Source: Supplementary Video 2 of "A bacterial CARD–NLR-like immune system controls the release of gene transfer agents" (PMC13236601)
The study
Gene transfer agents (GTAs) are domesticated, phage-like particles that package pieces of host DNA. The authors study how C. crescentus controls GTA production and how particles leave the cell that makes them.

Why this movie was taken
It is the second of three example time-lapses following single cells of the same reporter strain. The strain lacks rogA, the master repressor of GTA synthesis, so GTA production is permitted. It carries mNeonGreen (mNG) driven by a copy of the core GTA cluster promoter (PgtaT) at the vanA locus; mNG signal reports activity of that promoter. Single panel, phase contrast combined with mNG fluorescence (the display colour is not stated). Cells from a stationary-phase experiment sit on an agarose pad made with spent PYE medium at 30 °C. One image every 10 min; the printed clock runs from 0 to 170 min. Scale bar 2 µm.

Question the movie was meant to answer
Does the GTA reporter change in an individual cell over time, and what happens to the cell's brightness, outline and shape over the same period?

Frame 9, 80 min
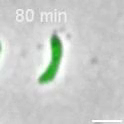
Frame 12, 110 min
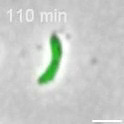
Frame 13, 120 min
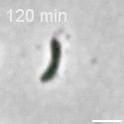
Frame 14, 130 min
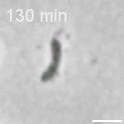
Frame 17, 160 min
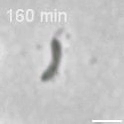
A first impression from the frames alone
Reporter protein leaves before the bulk of the cytoplasm: a two-step opening. Seen: between 110 and 120 min nearly all mNG disappears and the body shortens, yet at 120 min the body is still almost black in phase. The large fall in phase density comes only by 130 min, with little further shortening. Inference: a first opening drops turgor and passes small proteins, while ribosomes, nucleoid and any capsids stay inside until a later, wider breach. Established: holin/endolysin lysis also separates membrane opening from wall degradation, but the notes cite no recognisable phage lysis homologues among the induced genes. If GTAs leave only at the second step, mNG loss would mark death but not particle release. Lost mNG emission cannot be directly subtracted from the overlay, so the phase comparison is visual.

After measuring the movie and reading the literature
Dying cell loses reporter before its dense contents
In one of four dying bacteria filmed, the green reporter protein had almost gone while the cell was still dark and dense, and most of the density disappeared only by the next picture ten minutes later; whether this needs two separate openings or one leak that lets small things out first is untested.

What could not be tested comes first. No movie is sampled faster than 10 min, and none labels capsids, ribosomes or membrane breach in the lysing strain over time. Whether the cell opens once or twice, and when particles leave, is therefore untested. The repeat test was mixed.

Caulobacter cells that make gene transfer agents die and become pale, still-curved ghosts. The first reader saw that here the reporter leaves before the dense contents. For this cell that is correct. Between 110 and 120 min mNG falls about 90% (110 to 11) while the core stays dark (52 to 54, background about 200); the core pales by 130 min (101) and ends at 107. Focus is steady, and the authors' separate channels of the same cell agree.

A fully dark, mNG-poor frame occurs in 1 of 4 lysing cells. In 2 of 4, both in Video 3, mNG has gone when the core has made 37% and 53% of its eventual lightening, so there much of the density went with the reporter; by integrated darkness it was 63% and 69%. Their later decline is noisy and partly optical. Video 1 cannot resolve the order. In the main cell too, integrated darkness had fallen 22% by 120 min, more than the 11-14% that contraction alone causes, so some material had probably left.

Shrinkage is not a readout of the opening. Two of two measured lypABC-deleted cells contract and keep mNG. In the lysing strain the area falls before mNG loss in 4 of 4 cells, but clearly in only 1 and by 5-6% in 3; in the main cell most shrinkage shares an interval with mNG loss.

The best reading, inferred, is uneven emptying: small mNG escapes faster than ribosomes, DNA and capsids. One hole explains this as well as two. Tomograms in the paper show collapsed inner membranes with ribosomes and capsids still inside, but linking them to the 120 min cell is inference. Non-selective lysis caught part-way remains possible.

The source paper already states that mNG loss comes before the phase-light state and prints this cell. It does not, in the passages read, measure the lag or discuss particle timing. The nearest outside paper opened reports staged permeabilisation with shrinkage in peptide-treated E. coli. What remains new is small: a measured lag in one cell, weaker in two, and a caution that reporter loss may not date particle release. Second-scale imaging with labelled capsids would decide.

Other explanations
(1) One rapid, non-selective lysis sampled part-way at 120 min. For: residual 10% mNG, 22% integrated fall, Video 3 cells already 37-53% lightened, Video 1 simultaneous at this sampling. Against: the main core had not lightened while 90% of mNG was lost; phase non-linearity weakens that objection. About 0.2.
(2) Phase exposure taken first and the cell opened before the fluorescence exposure. For: exposure order within a time point is not given in the Methods passage read. Against: the 120 min phase image already shows contraction, a weaker halo and no contraction-darkening, and Video 3 gives intermediate phase after mNG loss in 2 of 2 cells. About 0.08.
(3) Display effects (phase non-linearity, mNG black level). For: the Video 3 mNG floor is about 0, so residual mNG there could be hidden; phase is non-linear. Against: main core 54 is neither clipped at zero nor near the 130 min value of 101; separate panels agree. About 0.08 as full explanation.
(4) mNG bleached, quenched or degraded inside the cell. For: measured lypABC-deleted cells lose mNG without lysis. Against: that takes hundreds of minutes (Video 4, 178 to 32 between 120 and 540 min) against at most 10 min here. About 0.03.
(5) Focus change. Against for the main movie: steady debris contrast. It does affect late Video 3. About 0.01.

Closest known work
Nearest: the source, PMC13236601 (opened), states the order, prints this cell and shows tomograms of retained capsids. Left as new: only the measured lag in 1 of 4 cells (weaker in 2) and the untested caution that reporter loss may not date particle release.
Nearest outside the source: PMC5509375 (opened), E. coli under LL-37; loss of periplasmic GFP over 2-3 min coincides with moderate shrinkage, then cytoplasmic-membrane permeabilisation with further shrinkage. Same: staged single-cell permeabilisation with shrinkage. Differs: peptide attack, outer membrane first, no comparison with phase density in the passages read.
PMC10611922 (opened): pyroptotic macrophages release soluble proteins but retain organelles. Same logic of large contents retained; differs in organism and in finding no size limit among soluble proteins.
PMC10865782 (opened): lambda holin; ThT entry about 13 s before explosive lysis, rod-shaped ghosts. Same: opening precedes lysis; differs in timescale and route.
PMC3423380 (opened): R. capsulatus GTA release by lysis of a subpopulation; no single-cell timing in passages read.
PMC13484751 (opened, only a short text available): phage D29 lysis with GFP loss and PI uptake; no lag seen in it.
PMC5682879 (not opened, abstract only): pore formation and lysis separable in pyroptosis.

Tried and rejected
Focus drift, duplicate frames and overlay artefact. Integrated darkness as a mass measure: phase is non-linear and contraction alone changes it by 11-14%; its values are still reported because they go against the simple reading. Contraction as evidence of opening: not valid in general, since 2 of 2 measured lypABC-deleted cells and the Video 3 lower cell contract with mNG kept. Localising residual mNG at 120 min: chroma blocks too coarse. Video 1 as a repeat: ends on its first mNG-negative frame. Searches found no bacterial study comparing reporter loss with phase loss in non-explosive lysis, but they cover titles and abstracts only.

